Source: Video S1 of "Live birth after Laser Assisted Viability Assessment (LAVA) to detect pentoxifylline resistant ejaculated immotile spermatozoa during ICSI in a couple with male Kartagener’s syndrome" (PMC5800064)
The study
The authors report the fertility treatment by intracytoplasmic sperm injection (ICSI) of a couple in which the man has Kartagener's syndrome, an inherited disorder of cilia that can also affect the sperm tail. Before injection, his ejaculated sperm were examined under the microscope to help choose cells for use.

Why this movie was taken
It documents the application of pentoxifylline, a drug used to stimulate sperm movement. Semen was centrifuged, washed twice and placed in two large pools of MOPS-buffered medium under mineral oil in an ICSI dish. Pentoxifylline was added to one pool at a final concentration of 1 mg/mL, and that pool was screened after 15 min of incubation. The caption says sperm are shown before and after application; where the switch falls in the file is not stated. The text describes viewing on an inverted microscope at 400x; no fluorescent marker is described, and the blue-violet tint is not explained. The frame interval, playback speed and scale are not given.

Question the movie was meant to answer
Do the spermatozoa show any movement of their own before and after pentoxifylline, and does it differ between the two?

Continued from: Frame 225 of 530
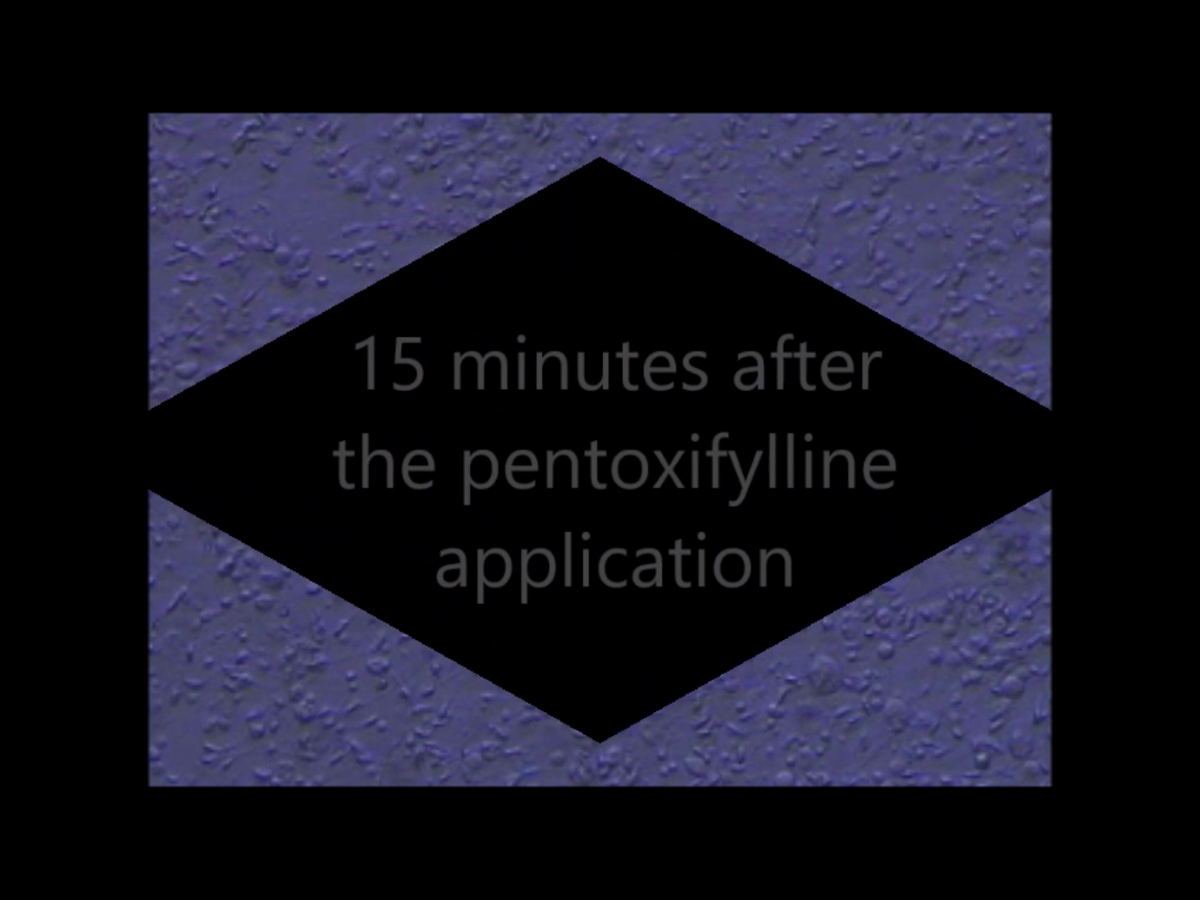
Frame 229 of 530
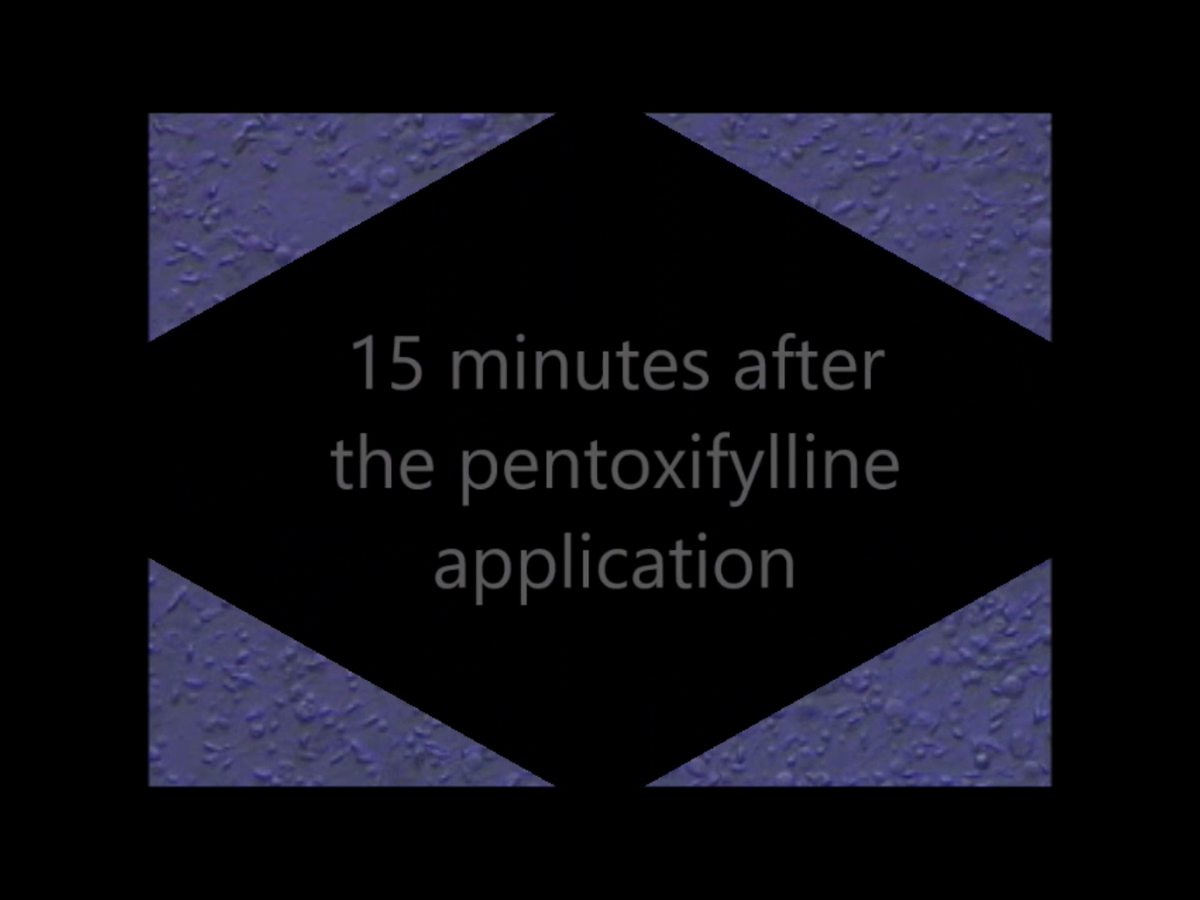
The untreated sperm show no change in the corners of the pool still in view: heads, loose clusters and round cells keep the same places and angles beside their neighbours while the title covers the rest. These remain the cells without drug, so the interval says nothing about pentoxifylline, and so short a view of so few cells adds little to the baseline of no detectable swimming.

What the next cells do will need careful reading. If tails beat, the motor must be at least partly intact and cAMP was probably limiting. If they stay still, a faulty axoneme becomes more likely but is not proved, because dead sperm cannot answer the drug either. Telling those apart would take a separate test of viability, such as a dye that enters only damaged cells or a check for tail swelling in dilute medium; neither is part of this recording so far.

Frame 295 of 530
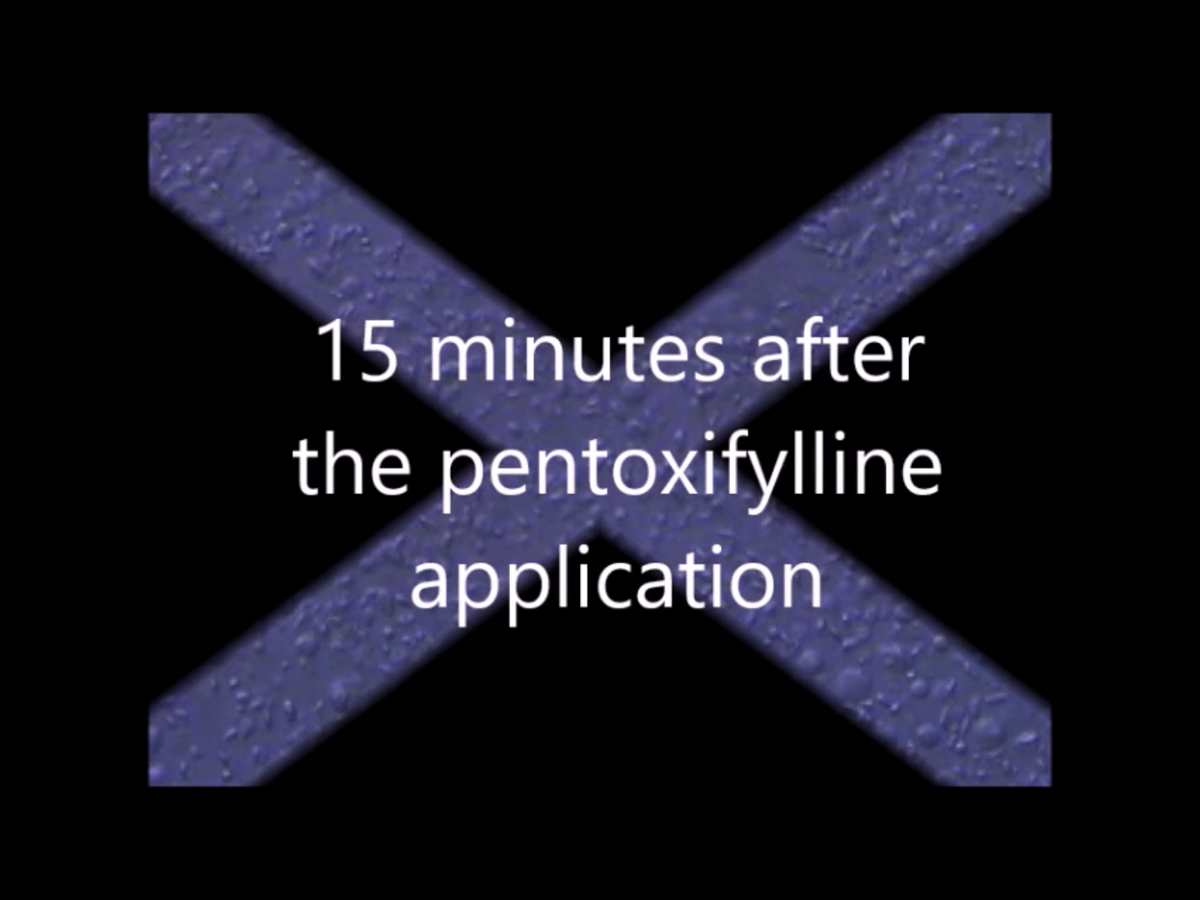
The first sperm from the drug-treated pool now come into view as the title clears, and after 15 minutes any rise in cAMP should already be under way in those still alive. Heads and round cells lie in a new arrangement, as expected for a separate pool. They are again a dense mix of single heads, loose clusters and scattered round cells, so the two samples look broadly comparable. Because this is the only view of them so far, it cannot show whether any tail beats.

Pentoxifylline slows the breakdown of cAMP but does not make it. The sperm must still produce it, mainly through a soluble adenylyl cyclase that bicarbonate and calcium stimulate, and must have ATP both for that and for dynein. Continued stillness could therefore also reflect weak cAMP production, besides a faulty axoneme or dead cells. The test is whether these heads now rock or leave their neighbours.

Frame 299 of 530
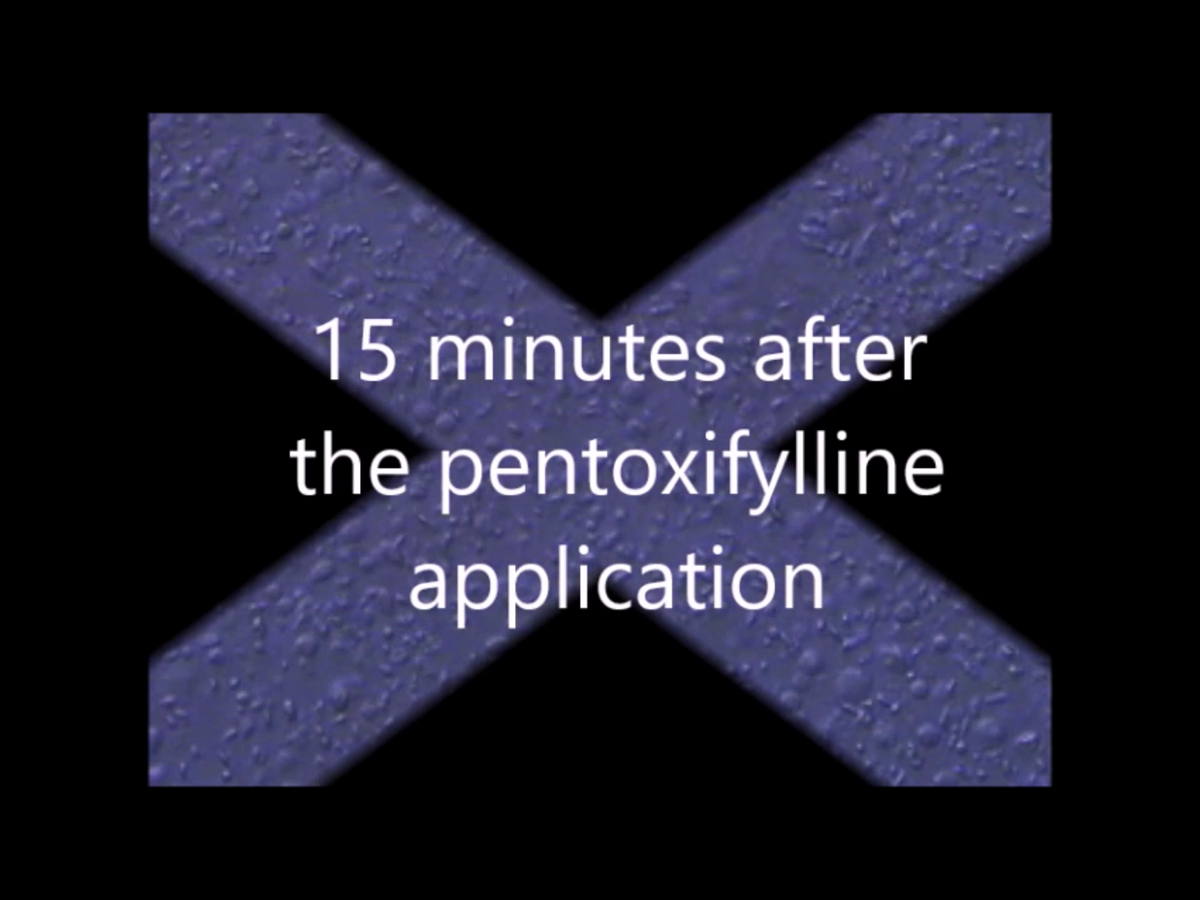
The drug-treated sperm show no visible change over these few frames: the heads, the dense cluster and the round cells already in view keep the same places and angles beside their neighbours, and the newly uncovered ones hold still too. No head swings and none moves off, so there is no sign yet of tails rousing after 15 minutes in pentoxifylline.

This is only a first, weak hint, because a few frames of a partly covered pool would miss slow or occasional beating. The drug's effect therefore remains largely untested. Because pentoxifylline should act throughout the pool, any response need not be confined to one area, but it could be limited to those sperm that are alive and have a working motor. The fully uncovered recording has to be searched for even a few twitching cells.

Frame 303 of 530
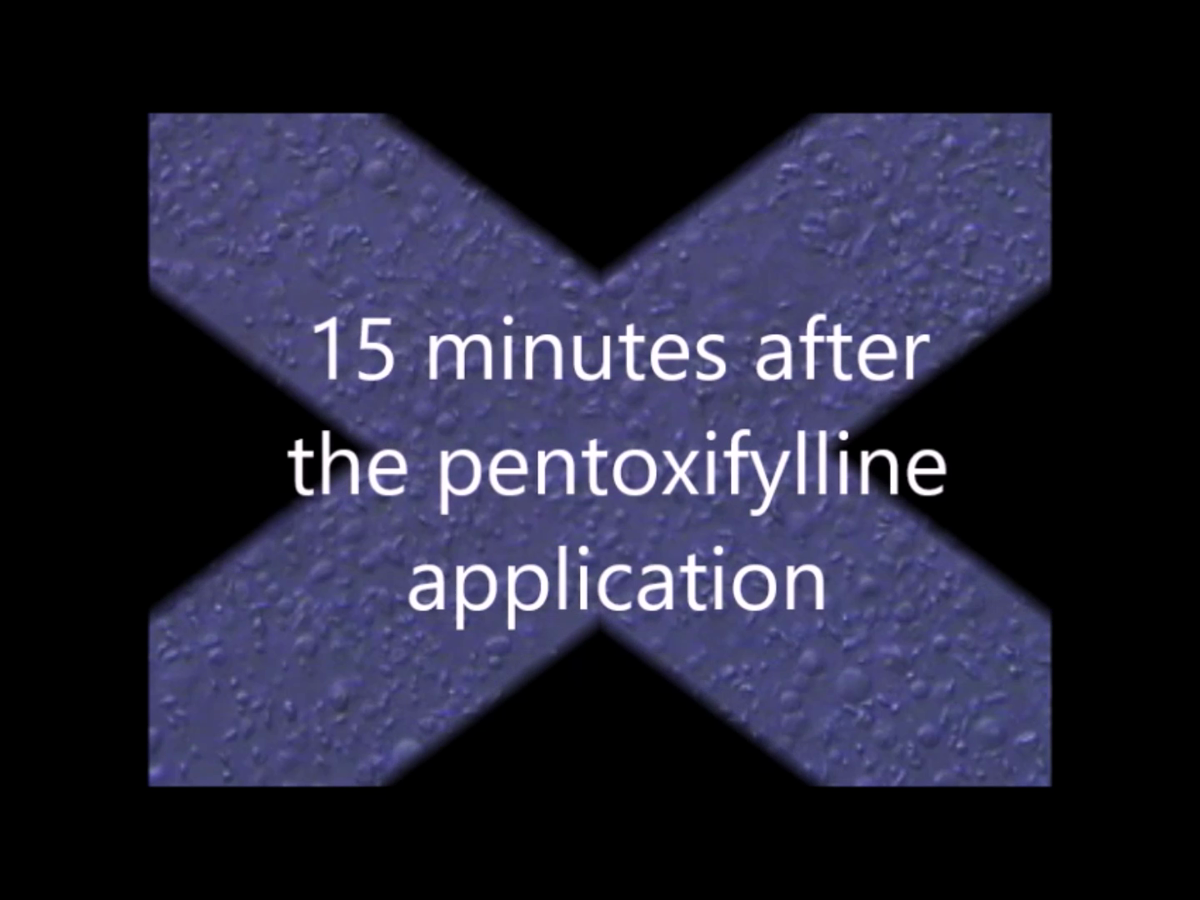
The drug-treated sperm again show no visible change: single heads, the dense cluster and the round cells keep the same places and angles beside their neighbours, and the cells newly uncovered as the title clears hold still too. No head swings and no sperm leaves its group, so pentoxifylline has roused no visible movement so far. The interval covers only a few frames, so this adds little to the earlier hint.

The dense cluster will be a useful place to look once the view is clear. When live sperm clump, their tails often keep beating, so the clump quivers or turns even though no cell can swim free. A cluster that stays rigid would suggest that its tails are not generating force, rather than that working tails are merely held back by their neighbours. It would still not separate a faulty axoneme from dead cells or cells short of ATP.

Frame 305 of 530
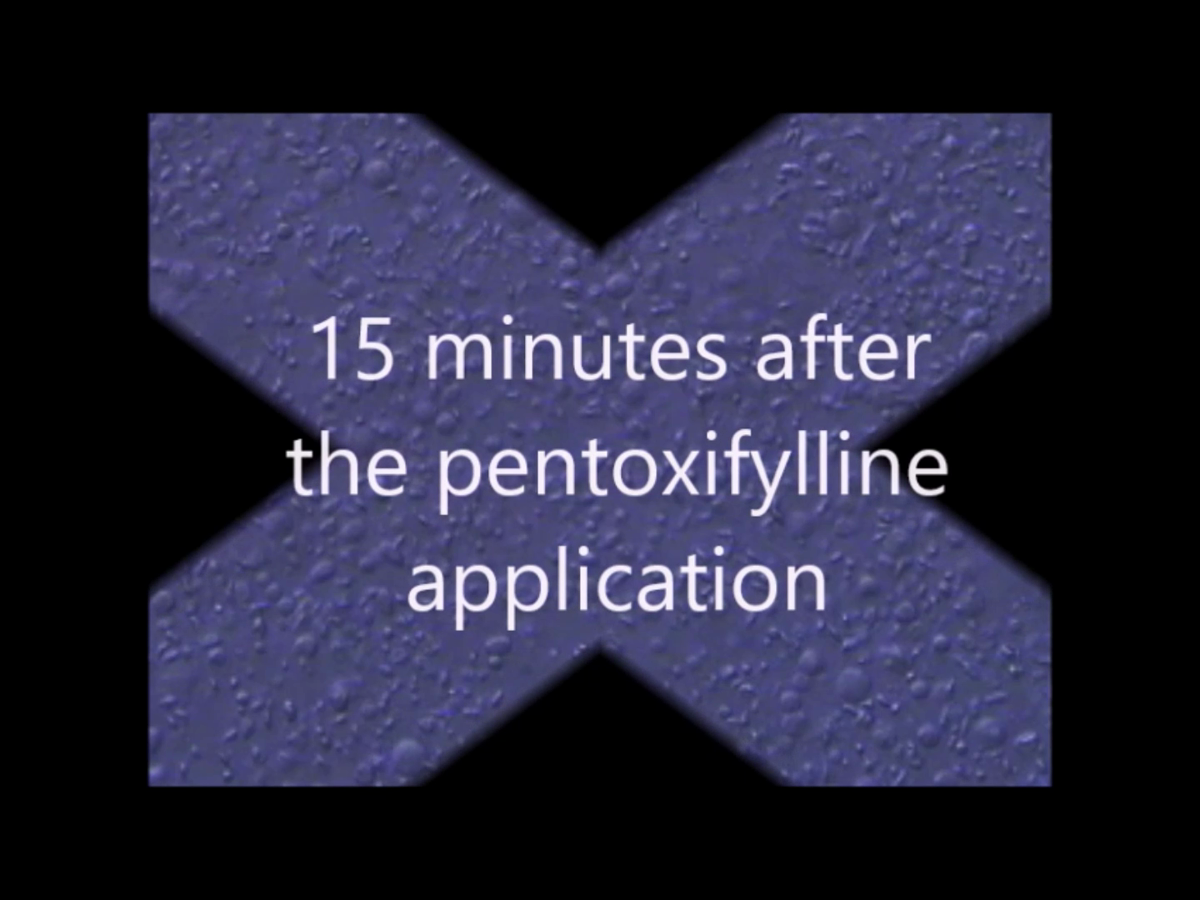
The drug-treated sperm show no visible change across these consecutive frames: heads and round cells keep their places and angles, and the cells uncovered as the title withdraws sit still beside them. This is too brief to tell whether pentoxifylline has raised tail activity.

The dense cluster appears to be sperm heads gathered around a larger round body, perhaps a leukocyte or immature germ cell, rather than sperm stuck only to each other. If those heads are attached to it, they could not swim away even with working tails, so only quivering or turning of the group would report force from their tails. The single sperm in the open gaps are therefore the fairer test of the drug, since a response there could show as forward swimming.

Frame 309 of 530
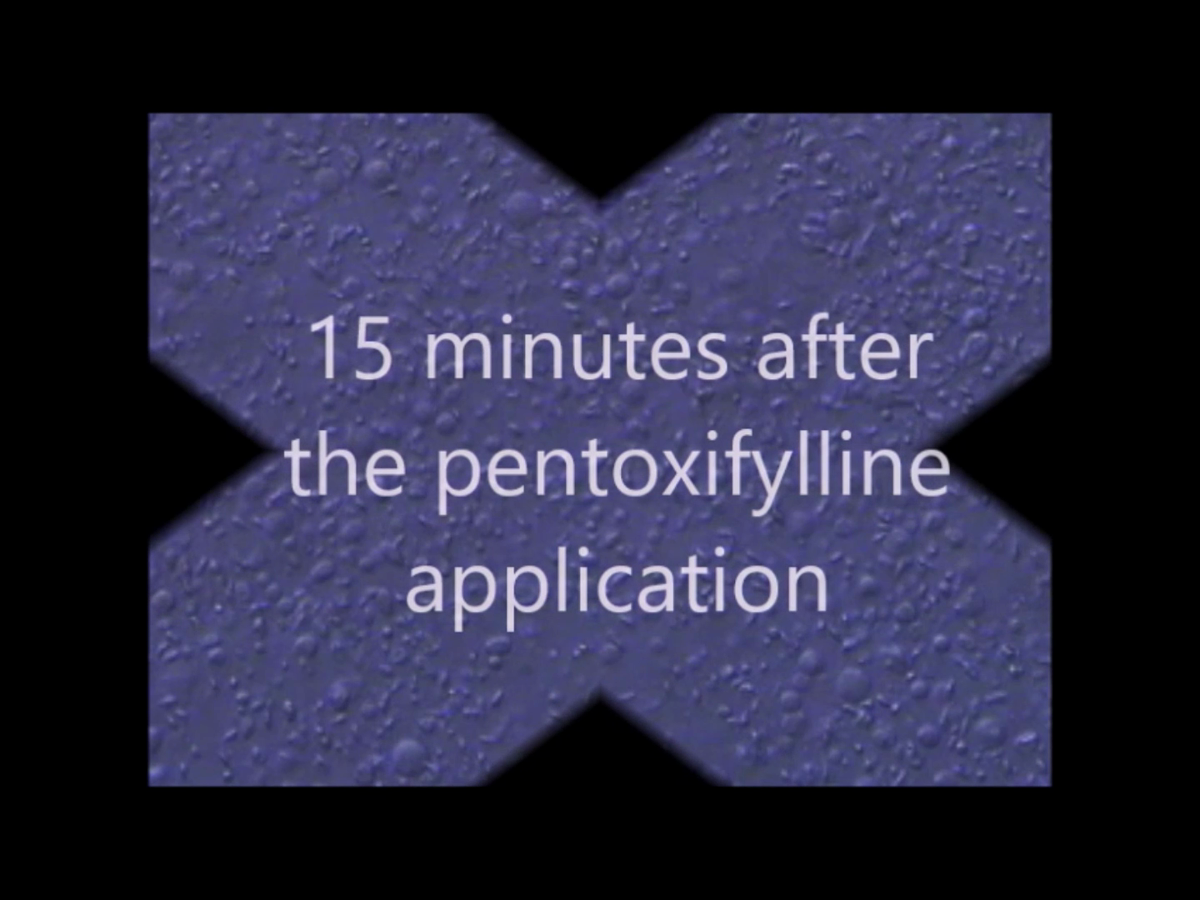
The drug-treated sperm show no visible change over these few frames. Single heads, the group around the larger round body and the scattered round cells keep their places and angles, and the cells newly uncovered in the middle of the pool also lie still. The view is still too short to test properly whether pentoxifylline has raised tail activity.

The wider view does show that round cells are common among these treated sperm, as they were in the untreated pool. They cannot be identified from shape here; in one large semen series most were immature germ cells and at most about a quarter were white cells (PMC4794220). If a good share here are leukocytes, they offer another possible reason for poor movement: in other semen samples, activated leukocytes release reactive oxygen species that can damage sperm. Pentoxifylline could not readily reverse such damage, so continued stillness would not point to the axoneme alone.

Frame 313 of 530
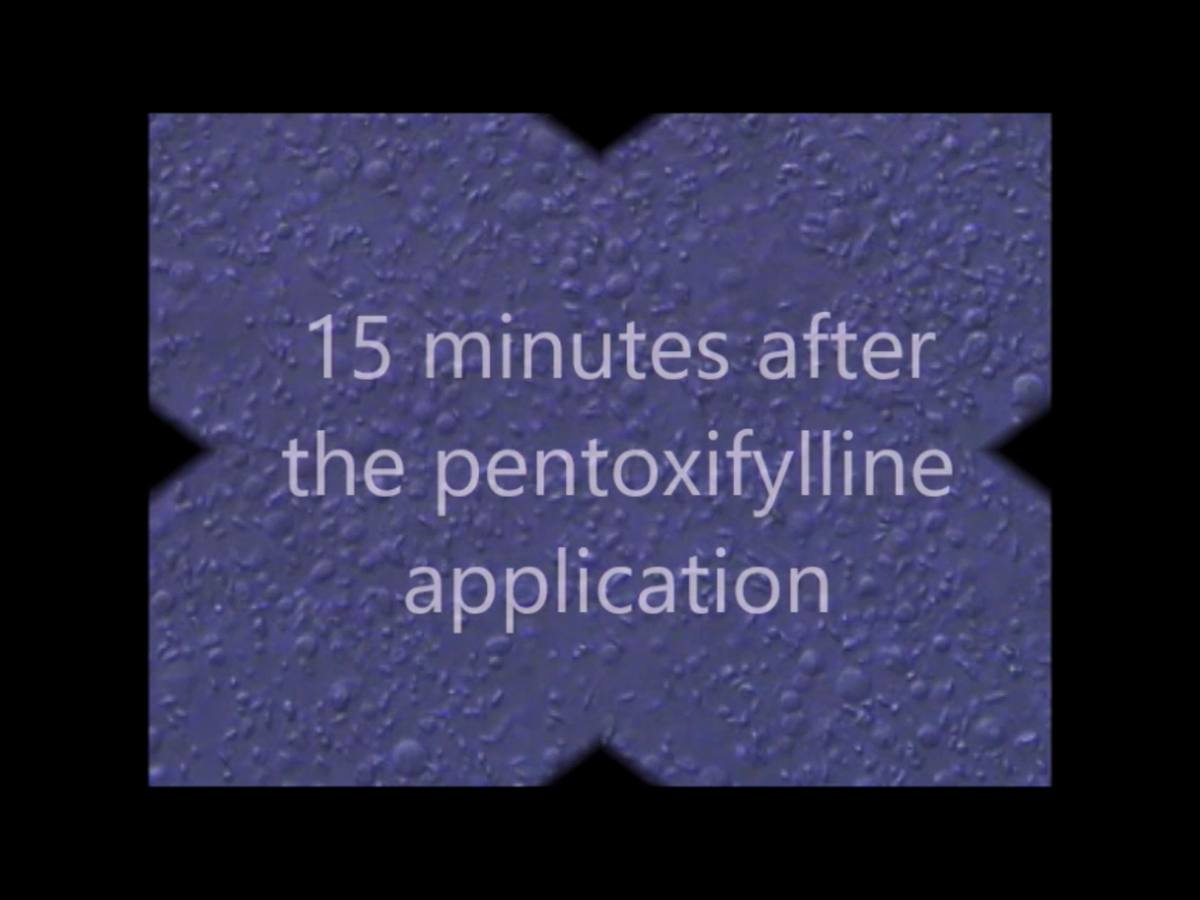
The drug-treated sperm show no visible change over these few frames. Heads in the open gaps, the group around the larger round body and the scattered round cells keep their places and angles, and nothing swings or swims away. The interval is too short to show whether pentoxifylline has raised tail activity.

A large round cell comes into view at the edge of the pool only because the title uncovers it. It is a little over twice as wide as a sperm head is long. Human sperm heads are typically 4 to 5 µm long, so it is probably around 10 µm across, which suits a leukocyte or an immature germ cell. Many of the other round bodies are smaller and may include spermatids or shed cytoplasm, so the oxidative damage by leukocytes I raised earlier remains only a possibility.

